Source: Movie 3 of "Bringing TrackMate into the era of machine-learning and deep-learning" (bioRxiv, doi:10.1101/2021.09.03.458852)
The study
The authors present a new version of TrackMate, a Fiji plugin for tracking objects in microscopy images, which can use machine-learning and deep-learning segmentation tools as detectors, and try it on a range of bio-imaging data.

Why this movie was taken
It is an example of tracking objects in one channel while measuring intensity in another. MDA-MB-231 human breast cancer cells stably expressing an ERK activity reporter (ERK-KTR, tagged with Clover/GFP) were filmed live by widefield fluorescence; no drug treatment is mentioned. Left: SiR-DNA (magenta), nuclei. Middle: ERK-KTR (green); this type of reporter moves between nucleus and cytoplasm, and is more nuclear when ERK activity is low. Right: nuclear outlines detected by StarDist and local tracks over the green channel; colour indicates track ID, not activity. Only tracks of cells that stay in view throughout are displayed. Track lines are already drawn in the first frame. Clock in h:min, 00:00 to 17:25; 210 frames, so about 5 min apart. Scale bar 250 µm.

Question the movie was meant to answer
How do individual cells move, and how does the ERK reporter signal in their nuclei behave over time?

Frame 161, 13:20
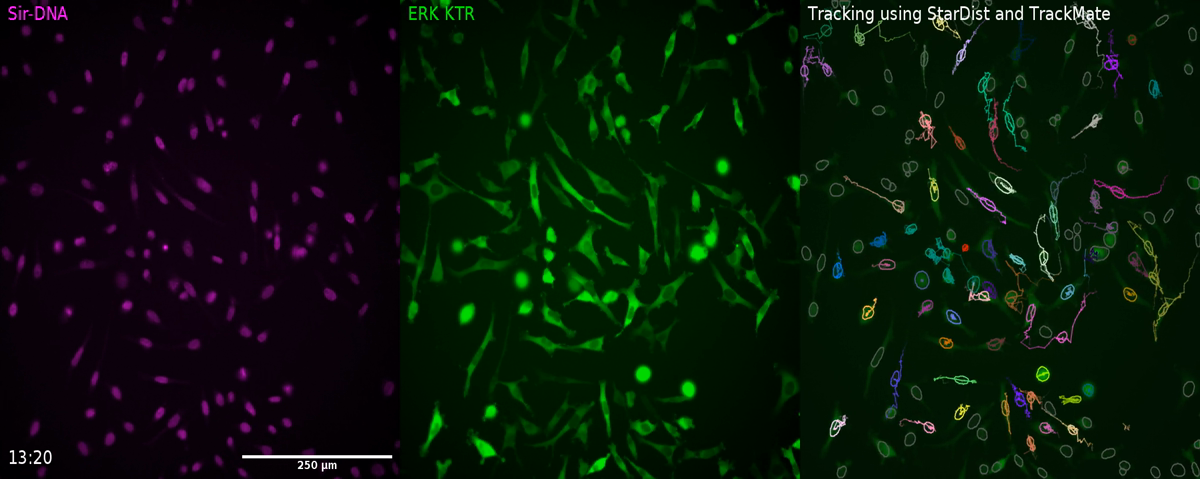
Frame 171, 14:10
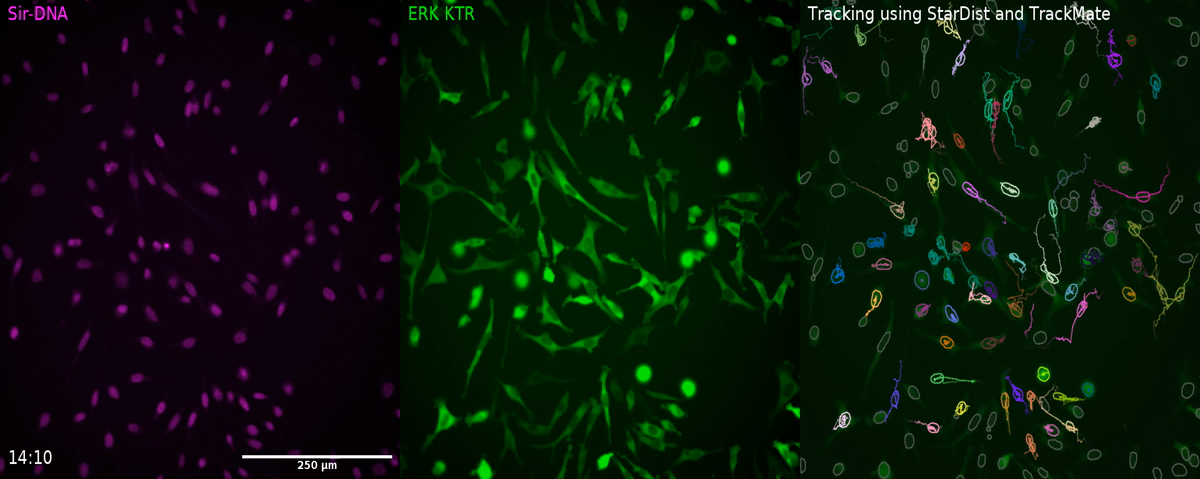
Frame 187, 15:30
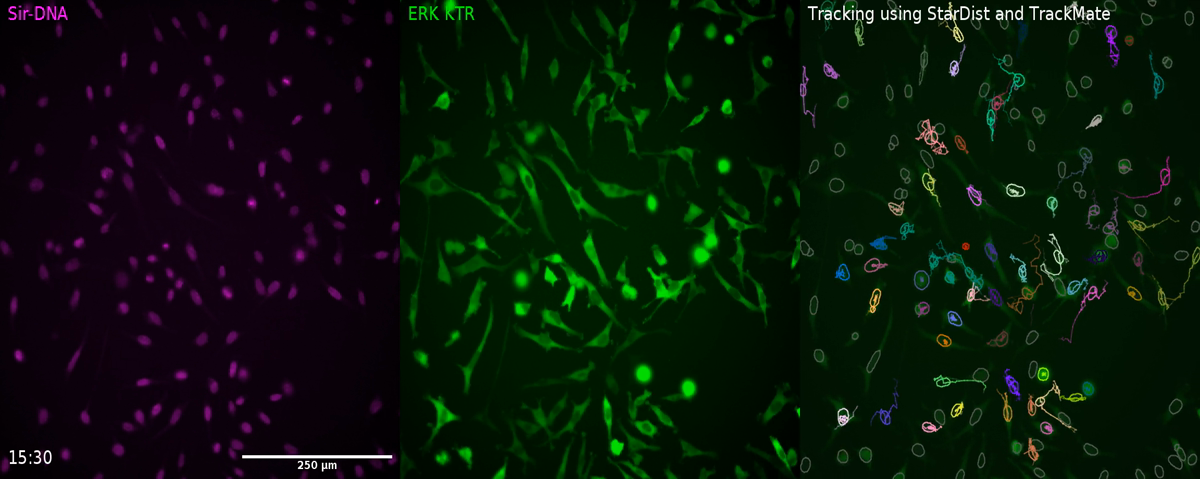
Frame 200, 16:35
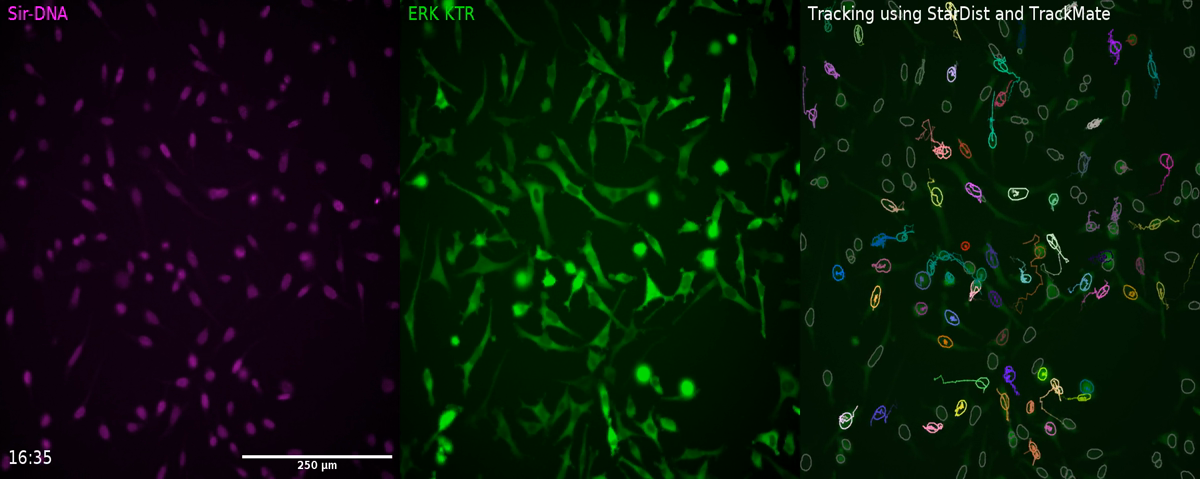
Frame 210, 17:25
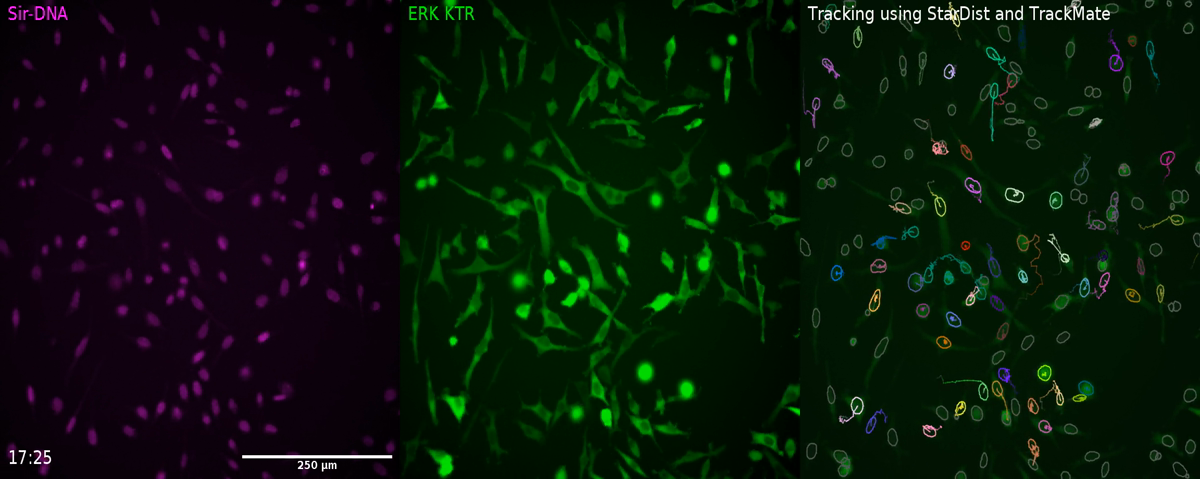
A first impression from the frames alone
A cleaved cell apparently fuses back into one outline with two nuclei. The cell furrows at 15:55 with two DNA masses by 16:00, the lobes stretch apart by 16:50, and from 17:10 one flattened outline holds two nuclei. Furrow regression after more than an hour fits an obstructed or unstable bridge. Overlapping daughters remain possible in widefield. It would be a live example of how the field's binucleate cell could have arisen.

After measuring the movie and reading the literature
Dividing cell halves rejoin outlines; fusion not shown
A dividing breast cancer cell pulled into two lobes and about an hour later drew back into one outline with two nuclei, but one of seven other divisions followed in the same movie did much the same and later parted into two cells, so the rejoined outline alone does not show that a lasting two-nucleus cell was made.

What cannot be tested comes first: there is no membrane label, no optical section, no bleaching of one half and no frame after 17:25. Shared cytoplasm and any cause are therefore untested.

What is seen, in one cell. A dim cell in the upper right rounds up at about frame 173 and separates its chromosomes at frame 193 (16:00). For 35 minutes the DNA masses sit 11-13 µm apart. The lobes then stretch to 21 µm at frame 203, with a visible neck about 10 µm wide, and by frame 206 the upper lobe has been drawn into the lower one. From frame 207 to 210 one flattened outline holds two nuclei, with bright reporter between them. Both nuclei come from the same division and carry similar DNA signal. Drift and repeated frames are excluded. The observation stands.

What it means is open. The best evidence for a reversed furrow is that the midline of this cell never fell below 0.67 of the nuclear level, while seven of seven other divisions fell below 0.5 within 45 minutes. But when those other sisters were as close as this pair (17-23 µm), their midlines read 0.42 to 1.0. At this distance widefield cannot show whether the neck had closed.

One of the seven other divisions is the key comparison. The pair that separates at frame 65 (x=136, y=223) narrows to a thin neck with nuclei 43 µm apart, returns to 7 µm in one outline, keeps that look for hours, then draws out to a thread at frames 134-140 and becomes two cells. Two more of the seven re-touch briefly and part. So the look can reverse. This does not prove two separate cells: that pair may itself have been truly joined for a while. I put sisters apposed or narrowly bridged at about 50% and true regression at about 45% (inference).

The field contains a stable two-nucleus cell (sampled frames 10-210), but nothing links its origin to this event.

The source paper uses the movie for nuclear tracking and reporter intensity; text, Fig. 2c and Fig. S4 report no division outcome. The nearest paper opened, PMC4891019, already describes daughters that approach and fuse after cytokinesis, under chrysotile. What is left is one possible untreated MDA-MB-231 example. SiR-DNA at 250 nM is a possible, untested cause (abstract opening).

The better lead is the frame-65 pair: rejoining, then parting without another mitosis. Late cutting of a bridge and cytofission both remain possible. A membrane marker and bleaching of one half would decide.

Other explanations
1. True furrow or bridge regression (45%). For: midline never dark (target 0.67 minimum; 7 of 7 others below 0.5), recoil over about 10 min, seamless green in the last 4 frames. Against: distance-matched controls span 0.42-1.0; 1 of 7 neighbours reversed the same look; only 20 min of follow-up; no membrane marker.
2. Sisters apposed, overlapping or narrowly bridged (50%). For: 3 of 7 other divisions re-approached and parted. Against: only 1 of those 3 resembled the target closely, and the midline stays bright.
3. A neighbour moved in: rejected; both nuclei come from one anaphase with similar DNA signal.
4. Drift, repeated frames: rejected. Widefield blur remains a real limit.
5. DNA-bridge obstruction, with or without help from SiR-DNA (250 nM): untested. No DNA strand is visible at this resolution; that does not exclude a thin one.

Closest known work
Nearest: PMC4891019 (opened). RPE-1 and LC-HK2 cells under chrysotile: about 20% of mitotic cells regressed to one cell with more than one nucleus after 4-16 h in cytokinesis; some daughters whose bridge seemed resolved approached and fused. Same: daughters part, approach and become one outline. Differs: fibre-treated, other cell lines, longer follow-up, later regression. Left as new for the flagged cell: only a possible untreated MDA-MB-231 example (n=1), unproven.
PMC5438690 (opened): binucleate cells counted in spheroids and in 2D cultures of TSA/pc, Hek293 and HeLa. Same: binucleation by unsuccessful mitosis without a drug. Differs: cells and focus.
PMC10509460 (opened in a check, but the searched words returned no passage; read only the opening): nanomolar SiR-DNA with light gives anaphase bridges in four human lines. Bears on a possible cause only.
Not opened, openings only: PMC5962532 (SiR-Hoechst, DNA damage and G2 arrest); PMC5192180 (abscission checkpoint failure gives a binucleate outcome); PMC7374626 (multinucleate amoebae later split through stretchy bridges).

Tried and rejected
- Midline brightness as a test of shared cytoplasm: fails, since control divisions at 17-23 µm read 0.42-1.0.
- Connection measure: can run through bright neighbours. It rises again in pairs whose nuclei are far apart (for example 0.48 at 44 µm, and 0.56 at 75 µm), and in the frame-143 pair (x=146) it returns to 0.72-0.96 at frames 176-191, where I could not exclude a neighbour or a tracking swap. I rely on it only where the images agree.
- The frame-65 pair's straight midline also rebounds to about 0.65 near 300 min after it has parted (a check plot), consistent with another cell crossing the line; not checked further.
- Area and total green as an overlap test: the mask is threshold-sensitive and failed at frame 204; it does not separate the rivals.
- The field's established binucleate cell shows two nuclei in the sampled frames 10-210; the numerical comparison with it failed to run, so I have no measured positive control for truly shared cytoplasm.
- The automatic division finder gave 111 candidates, most of them false. I kept 7 clear ones by eye, so this is not a census and gives no rate.
- Mitosis length was not compared with other cells.
- Searches for spontaneous regression in MDA-MB-231 and for cytofission found no direct match.

